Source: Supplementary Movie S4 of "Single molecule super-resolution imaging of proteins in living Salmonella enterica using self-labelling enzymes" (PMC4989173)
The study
The authors fuse bacterial proteins (secretion system subunits, a flagellar motor protein, a chemotaxis receptor, a transcription factor) to HaloTag or SNAP-tag, label them with cell-permeable dyes, and localize and track single molecules in Salmonella.

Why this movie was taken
It is one of four tracking movies, each of a different tagged protein. Here it is HilA, a transcriptional regulator of SPI1 and SPI4 genes, fused to HaloTag and labelled with the dye TMR (the legend says TMR-Star, the methods HTL-TMR). Living bacteria lie on agarose and are imaged with 561 nm excitation on a TIRF microscope. Grey-white spots are TMR signal; coloured lines are computed trajectories, one colour each. Single panel. The paper states 500 frames at 15 per second (31 ms exposure, 67 ms cycle); this file has 393 frames and a printed clock from 00:00 to 00:15, apparently min:s, which does not match exactly. The scale bar is unlabelled; the matching figure gives 1 µm.

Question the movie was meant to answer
Where do individual labelled HilA molecules appear in the bacterium, and how, if at all, do they move from frame to frame?

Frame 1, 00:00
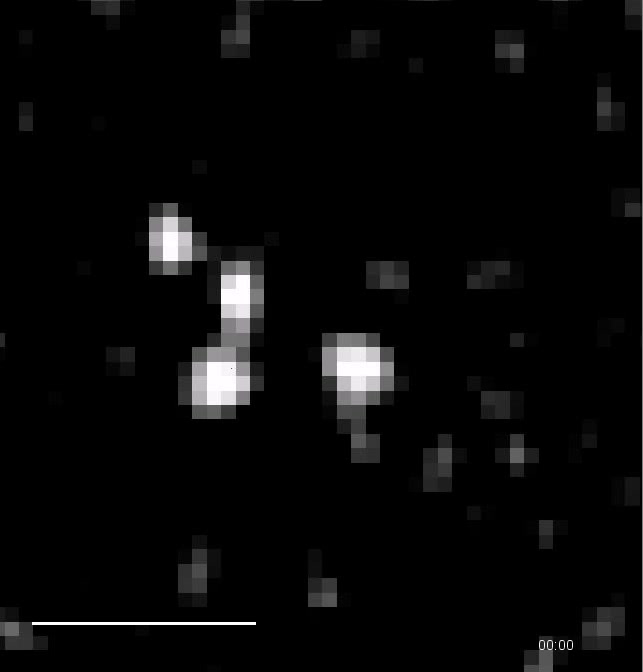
The system is HilA at work inside a living Salmonella. HilA is a cytoplasmic, DNA-binding activator, and from other work it switches on SPI1 genes for the invasion secretion system and SPI4 genes for adhesion to host epithelium. To find its promoters, such a protein is expected to alternate between free diffusion, brief non-specific contacts with the nucleoid and longer stays at specific sites. HaloTag binds TMR covalently, so each dye reports a HilA fusion, apart from any unbound or non-specifically stuck dye. The movie probes how far each molecule moves between exposures about 67 ms apart, and so whether HilA roams or is held.

In this first frame, four bright TMR signals lie within roughly 1 µm of one another, close enough to share one bacterium, though no cell outline is visible to confirm this. Most are compact, about 0.3 µm across, near the diffraction limit. A freely diffusing cytoplasmic protein would probably smear during a 31 ms exposure, so these HilA molecules may be slowed or DNA-bound. The brightest could hold more than one molecule, and the two joined by a dim bridge may be overlapping neighbours. The weak, scattered specks are probably background. No trajectories exist yet, so mobility remains undetermined.

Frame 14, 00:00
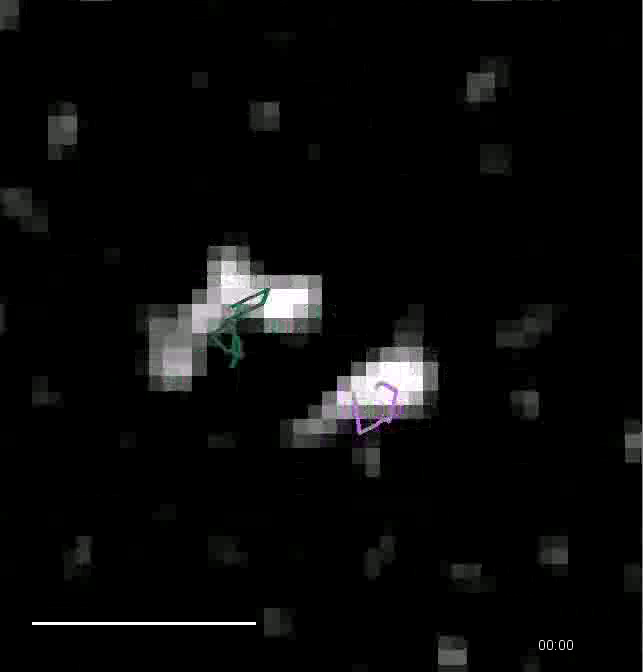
HilA is mobile here rather than fixed: within under a second the labelled molecules shift, stretch and merge, and two tracks fold back on themselves within about 0.2 to 0.4 µm. The left track begins with steps near 0.1 µm, then makes excursions of about 0.2 µm and partly returns. This could be a molecule hopping between weak DNA contacts, but several TMR signals overlap there, so the track may also switch between neighbours. The right track stalls while its signal dims and spreads, then resumes; blinking, faster motion or leaving the TIRF field could each explain that.

Such steps are shorter than expected for free cytoplasmic diffusion, which in other bacteria can cross a cell within a frame or two, so repeated non-specific nucleoid binding is plausible. Linking only nearby positions also favours slow movers. The elongated, joined signals weaken my earlier suggestion of stable DNA binding; no molecule shows a long stay at one site.

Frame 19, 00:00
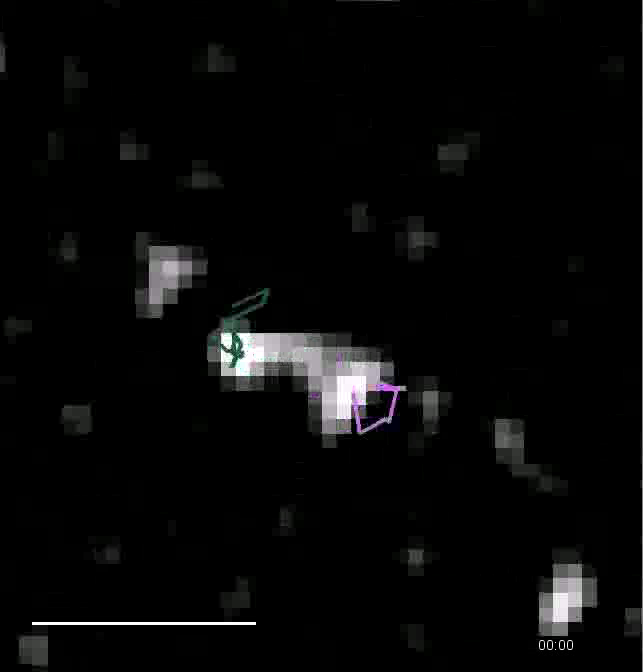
HilA molecules show two behaviours over this third of a second. The right-hand one keeps within about 0.1 µm for several exposures, its TMR compact and bright and its track folding back on a short segment. It then smears, and in the last exposure the signal lies roughly 0.25 µm closer to its neighbour. A pause followed by release would fit HilA briefly holding nucleoid DNA and letting go, although a stay of about 0.3 s cannot separate a promoter from non-specific contact. This qualifies my earlier note that no molecule lingered, though the stay is still short.

The left-hand HilA keeps roaming, its signal stretching and contracting as it shifts 0.1 to 0.3 µm between exposures. Its track stays more tightly knotted than the signal, so it may understate the motion. A dim bridge now joins the two signals, probably from blur or overlap rather than binding.

A bright signal also appears more than 1 µm away: perhaps another HilA entering focus or recovering from a blink, or loose dye.

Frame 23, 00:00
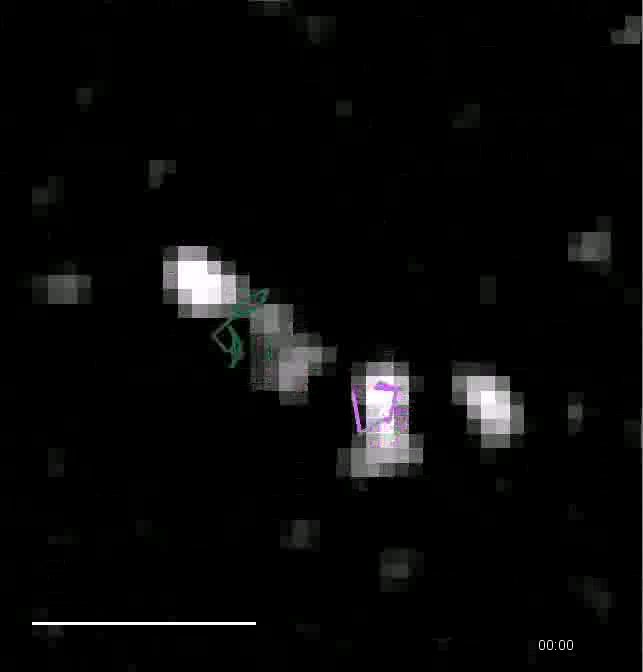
HilA still roams in a confined way, with at least three labelled molecules moving independently over about a quarter of a second. The central one stays compact and bright while it shifts by roughly 0.2 µm and back between exposures, then only a dim smear remains there. If this is one molecule, such steps suggest an apparent diffusion near 0.1 µm²/s, well below what is typical of free cytoplasmic proteins elsewhere, and would suit repeated nucleoid contacts. The smear could be release into faster motion, defocus or blinking, or the molecule may have joined the leftmost HilA, which brightens as it shifts toward it.

On the right, TMR dims, splits into two signals and partly rejoins, so identities there are uncertain. The right track barely grows meanwhile, so its compactness may reflect missed links, weakening my pause-and-release reading. The distant bright signal vanished after one exposure, and another appeared about 0.5 µm beyond the right-hand HilA; either could be a fast molecule or loose dye.

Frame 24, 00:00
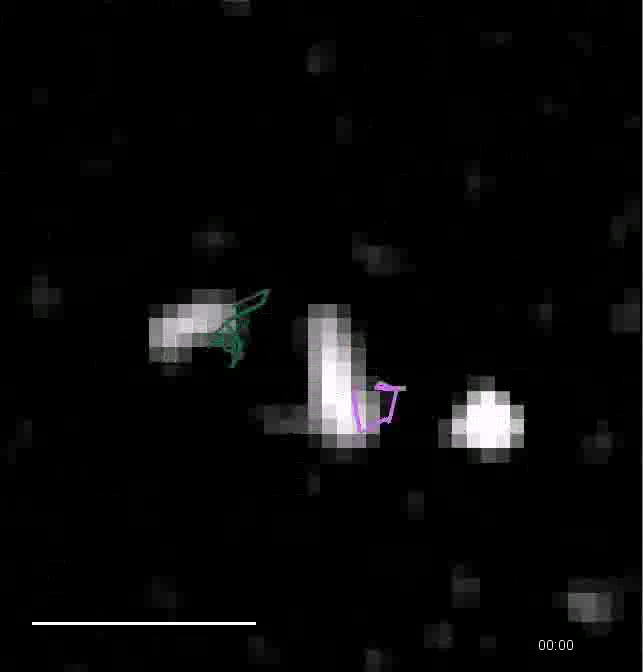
HilA now shows contrasting mobility among neighbouring molecules. The outermost one on the right, which I had considered a possible fast molecule or loose dye, is still there, compact and brighter, within about 0.1 µm of its previous position. If it is the same molecule, it is held or very slow, which would suit DNA binding, although stuck dye would look similar and no track has been drawn on it.

Next to it, TMR forms a streak about 0.6 µm long, roughly twice the width of a single compact signal. One HilA diffusing at around 1 µm²/s could smear this far in 31 ms, but its photons would be diluted. Because the streak is bright, two overlapping molecules seem more likely, perhaps the former central and right-hand HilA. My earlier estimate of 0.1 µm²/s should therefore not be taken to describe all the molecules.

The leftmost HilA dims and lengthens as it shifts about 0.2 µm, consistent with faster motion or partial defocus. The right track barely grows and does not follow the streak, so the tracks probably under-sample fast motion.

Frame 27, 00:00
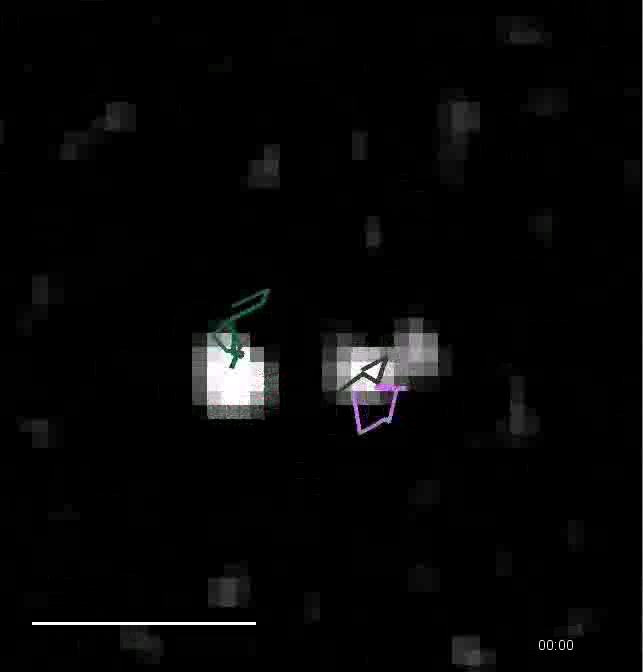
The outermost HilA does not stay put: its compact signal is gone one exposure later, so my suggestion that it was held there, or was stuck dye, loses support. It may have blinked, bleached or left focus. It may instead have jumped about 0.5 µm into the central group, where TMR gathers into one bright patch, then separates into a dim streak and a compact spot roughly 0.3 µm apart, and ends as a compact signal with a dimmer neighbour. This fits at least two HilA molecules passing within the diffraction limit; it need not mean they bind each other. A new track through this group turns back on itself in steps of about 0.15 µm, though it may swap molecules.

The leftmost HilA shifts about 0.3 µm in three steps of roughly 0.1 µm, ending compact and bright. That is probably slowed diffusion with repeated nucleoid contacts; so short a run does not show directed movement. The right track stays frozen and has probably ended, so its stillness says nothing about binding.

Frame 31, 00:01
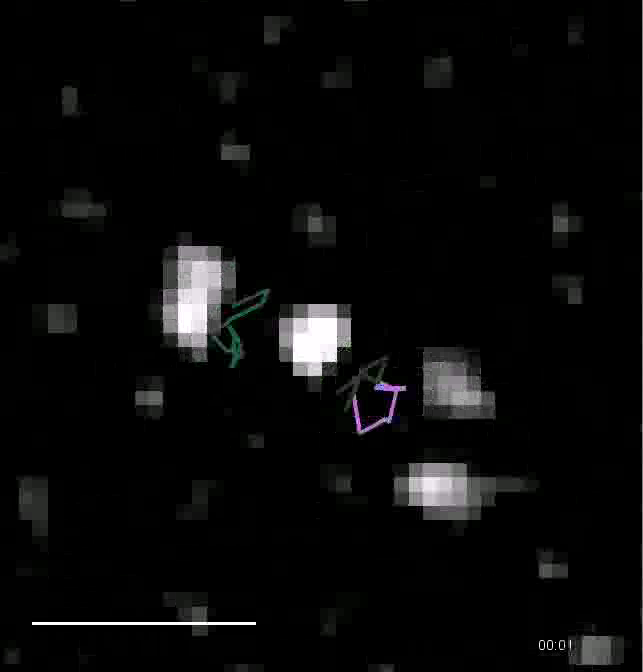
Several HilA molecules now spread through the putative cell by fast, irregular motion. Within two exposures the right-hand group changes from a bright patch with a dimmer neighbour to an angled streak, then to three signals. It ends with four TMR signals, including the leftmost, spanning about 1.4 µm. At least four labelled molecules are therefore likely, and the crowded group is a chance overlap rather than a lasting HilA complex.

If nearest signals are the same molecule, the central HilA moves about 0.3 µm in its last step, or roughly 0.3 µm²/s. That is faster than my 0.1 µm²/s estimate and suggests shorter or fewer DNA contacts, although identities could be swapped.

The leftmost HilA drifts about 0.4 µm in steps of 0.1 to 0.2 µm, dims briefly, then turns and elongates. The turn favours a random walk over directed movement. Its track no longer follows it, so the tracks miss the mobility visible here, and no HilA shows sustained binding.

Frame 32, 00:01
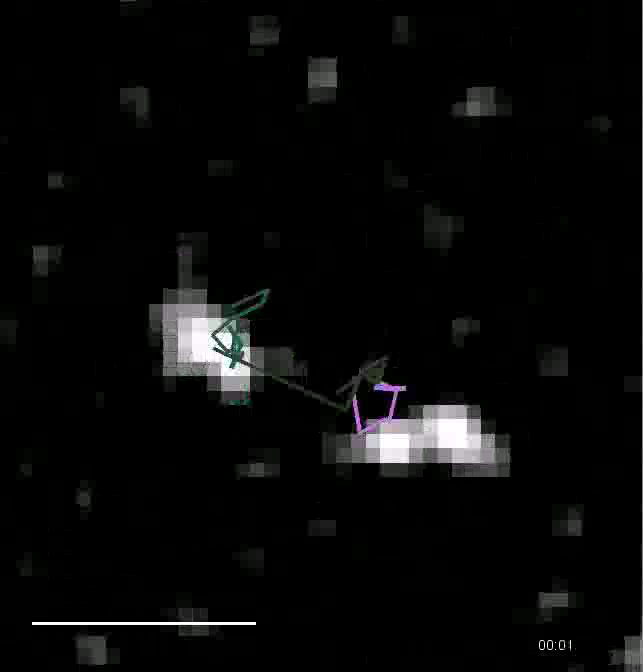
HilA molecules regroup: the four separate TMR signals become two joined pairs, which fits independent wandering inside a shared, small volume. The central HilA leaves its previous position. It most simply moved about 0.4 µm into the left-hand group, where TMR now has two peaks, the second on the side facing it. On the right, the two signals become neighbours about 0.25 µm apart, reachable by steps of roughly 0.2 to 0.3 µm. Such proximity is probably chance crossing rather than HilA assembling, since earlier groups also separated.

One track now makes a straight link of about 0.65 µm from the central region to the left-hand group. If it is one molecule in one cycle, it implies roughly 1.5 µm²/s, plausible for HilA released from DNA. However, the link bypasses the bright central signal just seen, so it may bridge missed exposures or swap molecules. It also corrects my statement that only nearby positions are linked.

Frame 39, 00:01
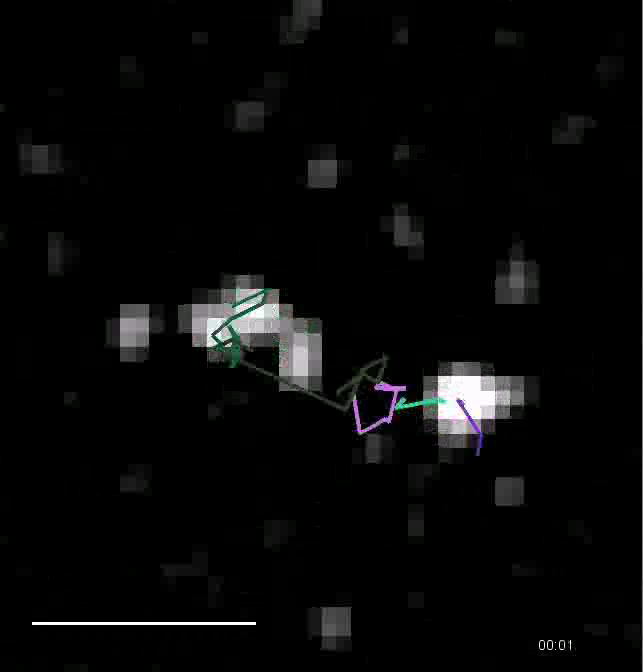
HilA keeps exploring the same small volume, and more labelled molecules take part than I thought: at one moment up to six TMR peaks are visible, three on each side, so my minimum of four was probably low. The left-hand signals vanish together for one exposure while the right-hand ones merge into a broad, bright patch, then a compact left-hand signal returns. HilA may have crossed about 0.8 µm and come back, requiring apparent diffusion of roughly 2 µm²/s, plausible for protein free of DNA. Blinking or defocus could also hide it, so "leftmost HilA" need not have been one molecule throughout.

On the right, three peaks strung over about 0.65 µm give way to one bright signal that stays within about 0.1 µm for the last exposures. Two new tracks converge there in steps of 0.1 to 0.2 µm. Slowing on the nucleoid is possible, but overlapping molecules could produce the same apparent pause, and the stay is too short to show promoter binding.

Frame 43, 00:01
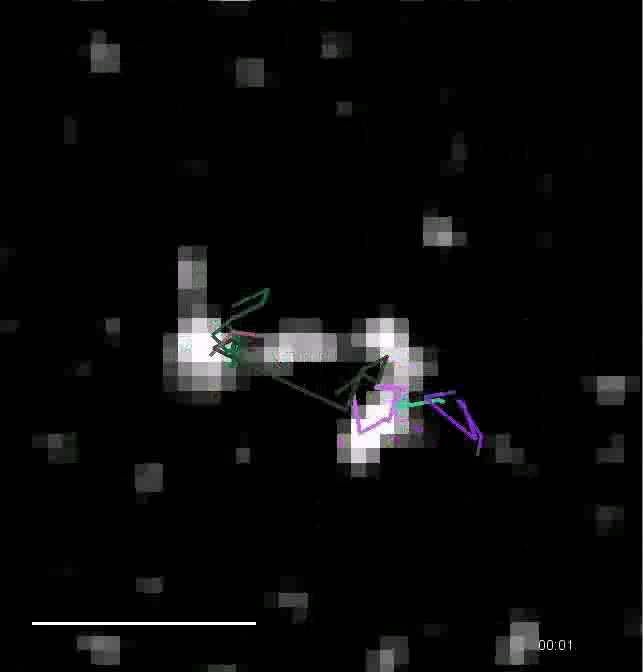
HilA resumes wandering: the bright right-hand signal I thought might be slowing on the nucleoid moves about 0.2 µm outward, then 0.3 µm back toward the centre, so any pause was brief. A track now follows this out-and-back path reasonably well. If it is one molecule, its steps imply roughly 0.2 µm²/s, intermediate between firmly bound and freely diffusing protein, and repeated short DNA contacts would probably slow HilA this way.

The right-hand TMR then dims into a streak about 0.45 µm long, as expected if a molecule speeds up or partly leaves focus, and one exposure later two bright signals lie about 0.4 µm apart. At least two HilA molecules were probably overlapping or dark there.

On the left, two signals reduce to one compact HilA that holds within about 0.05 µm for two exposures, then shifts about 0.2 µm. Dim TMR now lies between the groups, possibly a fast HilA crossing between them, but no single molecule can be followed across.

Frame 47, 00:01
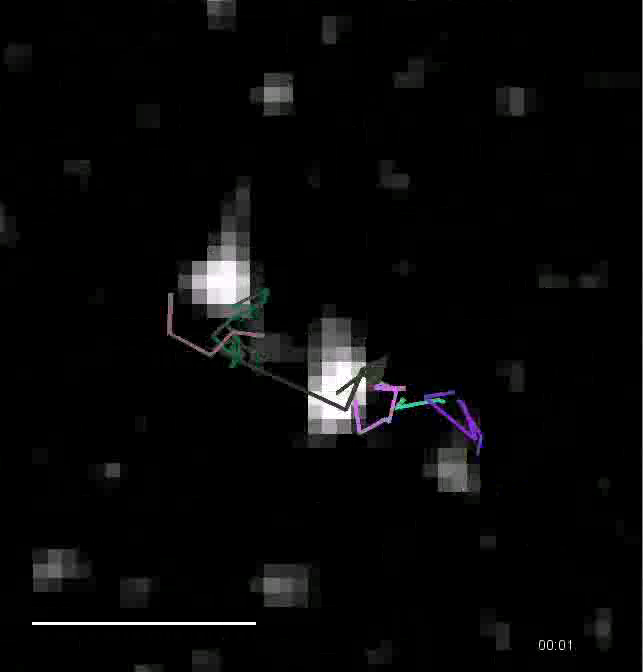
HilA alternates between well-resolved and smeared or nearly invisible states, as expected of molecules that change speed or depth as they search the cell. The left-hand HilA moves outward, then its bright TMR gives way to three dim signals and almost vanishes, before a bright, tailed signal reappears about 0.2 µm from the remaining dim ones. Complete bleaching of every dye there is therefore unlikely; fast diffusion, defocus or blinking fits better. A track follows the outward run in steps of 0.15 to 0.2 µm, but stops as the signal fades.

The central HilA jumps about 0.3 µm, then only 0.1 µm, possibly slowing on the nucleoid. The outermost right-hand HilA stays within about 0.1 µm for three exposures while dimming, too briefly to show promoter binding.

The dim TMR between the groups became compact almost in place before disappearing, weakening my suggestion of a fast crossing.

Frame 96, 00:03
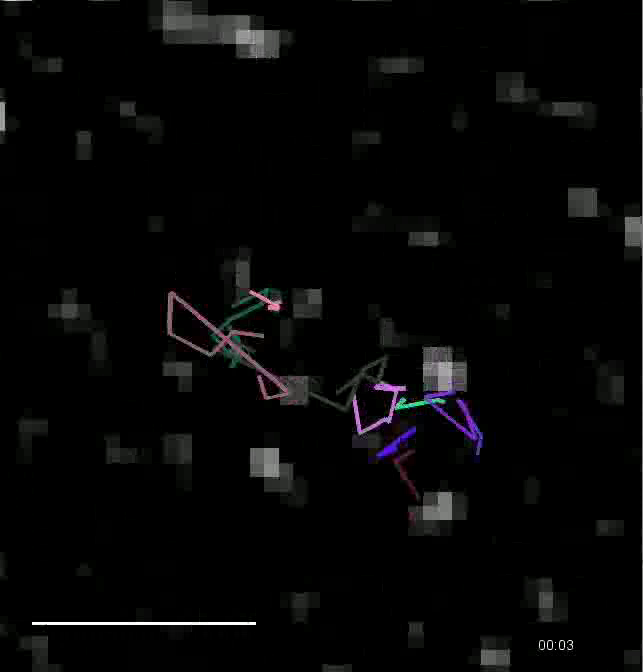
One HilA now stays put for long enough to suggest genuine DNA binding. In the left-hand group, bright TMR remains within about 0.1 µm of one point for 27 successive exposures, scattering by only about 0.05 µm, and the track on it collapses into a tight knot. That is about 1.0 s by the printed clock, or 1.8 s at the stated cycle. Its apparent diffusion, below about 0.03 µm²/s, resembles the immobile class of another Salmonella regulator, SsrB, at about 0.04 µm²/s [PMC6557628]. This revises my view that no HilA shows sustained binding. A specific promoter is possible, but slow nucleoid contacts or HilA held in a larger complex would look similar. Meanwhile labelled HilA on the right still shifts by 0.1 to 0.35 µm between exposures, so the stay is not a general slowing of the cell's interior.

The held signal is lost within a single exposure. A right-hand signal about 0.8 µm away was already present one exposure earlier, so it is a second HilA rather than the released one. One-step loss fits bleaching or blinking of a single dye at least as well as release, and the true stay may have been longer.

Elsewhere the left-hand neighbour wanders, dims and is lost, while a right-hand HilA keeps roaming for a few more exposures. By the end only weak TMR remains, so most labelled HilA has probably bleached, blinked or left focus; it need not have left the cell.

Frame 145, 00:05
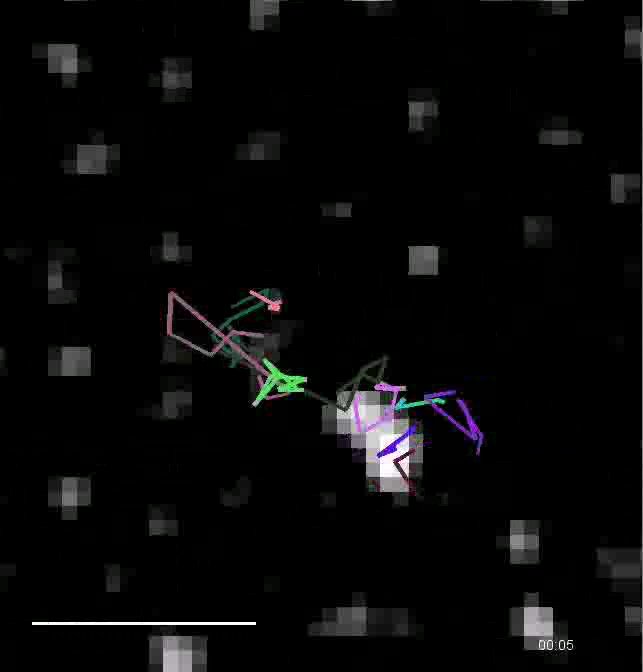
Labelled HilA is still active in the cell: bright TMR returns repeatedly after the near-dark moment, so I overstated the loss. Some dyes had only blinked or left focus, or molecules came in from deeper in the cytoplasm. About half of the exposures now show no bright signal, and most of the others show just one, so successive sightings are easier to relate than in the crowded first second.

One HilA can plausibly be followed through twelve successive exposures. It starts on the right, passes through the centre to the inner side of the left-hand group in steps of about 0.15 to 0.3 µm, and there wanders within about 0.2 µm for six exposures, where the only new track forms. That is looser than the earlier knot and suggests slowed motion, probably repeated nucleoid contacts. In the next exposure the signal lies about 0.65 µm away on the right, then about 0.3 µm farther out. If this is one molecule at the stated cycle, the jump implies roughly 1.6 µm²/s, as expected if HilA left the DNA and diffused freely; one dye fading as another lights up remains possible.

After several dark exposures TMR reappears on the inner left, and is then seen on the right 0.65 µm away in the following exposure. The current right-hand signal has two peaks, roughly 0.25 µm apart, probably neighbouring molecules, with no new track to show their mobility.

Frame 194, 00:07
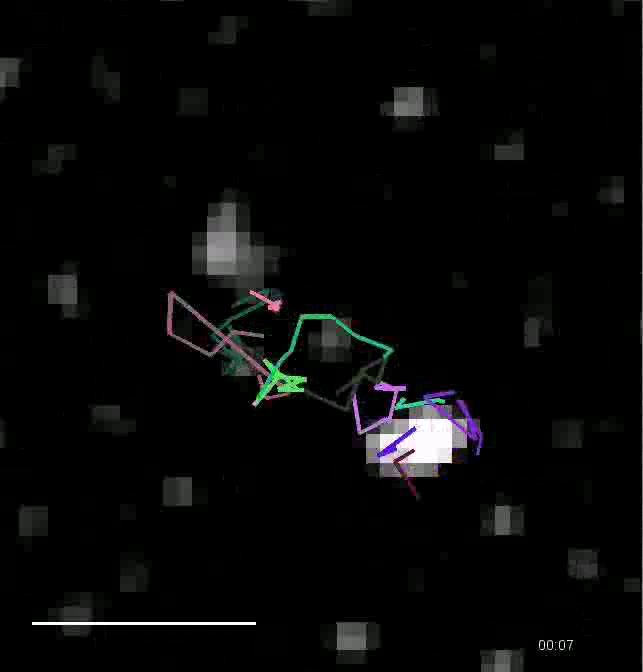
One HilA now crosses much of the putative cell, showing that the central and left-hand regions are not separate pools. The right-hand pair is lost. TMR returns for four exposures, moving from centre to right in steps of 0.2 to 0.4 µm, then stays near background for about 15 exposures. A bright central signal then appears and first shifts by 0.2 to 0.5 µm between exposures, faster than the track that follows. That curved track ends in the left-hand group, covering about 0.65 µm net in six steps of 0.12 to 0.18 µm, and bright TMR accompanies it in every exposure, supporting continuous travel better than the earlier single long link did. HilA has no known motor, and so short a run is compatible with a random walk, probably slowed by brief nucleoid contacts without lasting capture.

After another near-dark spell, TMR reappears on the right and at the outer left in the same exposure, so at least two labelled HilA molecules remain and the right-hand one need not be the HilA just tracked. The right-hand signal is now bright and elongated, while the left-hand one weakens as it shifts about 0.25 µm, probably moving faster or defocusing. The dark spells again look like blinking or defocus rather than complete bleaching.

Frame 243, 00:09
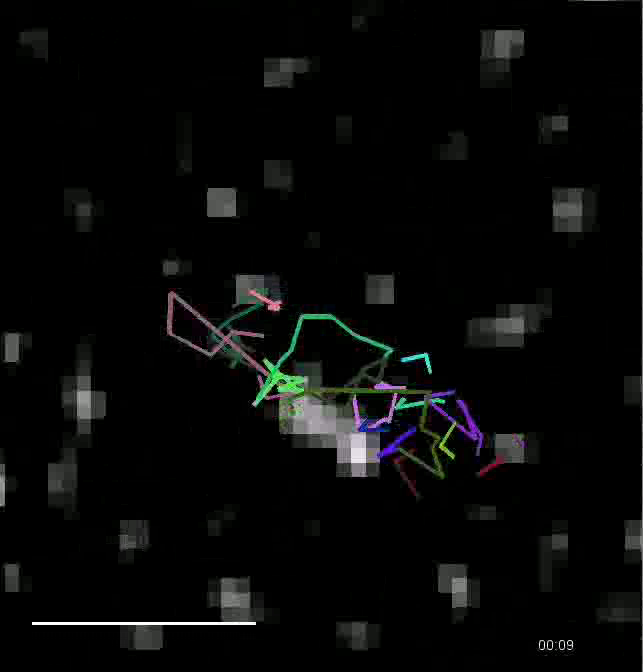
HilA again crosses between the two sides of the putative cell, this time apparently switching speed on the way. A new track wanders on the right in steps of about 0.1 to 0.2 µm, makes one straight link of nearly 0.6 µm toward the left-hand group, then shortens its steps again. Bright TMR does move from the right to that side, which supports the link better than the earlier long one. If it is one molecule in one stated cycle, the jump implies roughly 1.3 µm²/s, as expected if HilA left the nucleoid, diffused freely and was slowed again; a swap between molecules is still possible.

Bright TMR then returns to the right, where two signals about 0.3 µm apart show that at least two labelled HilA molecules remain. They fade, and a streak with two peaks now spans the centre. The other new tracks last only a few steps, probably because HilA soon blinks, defocuses or outruns linking. No new track shows a long stay, so sustained binding remains the exception.

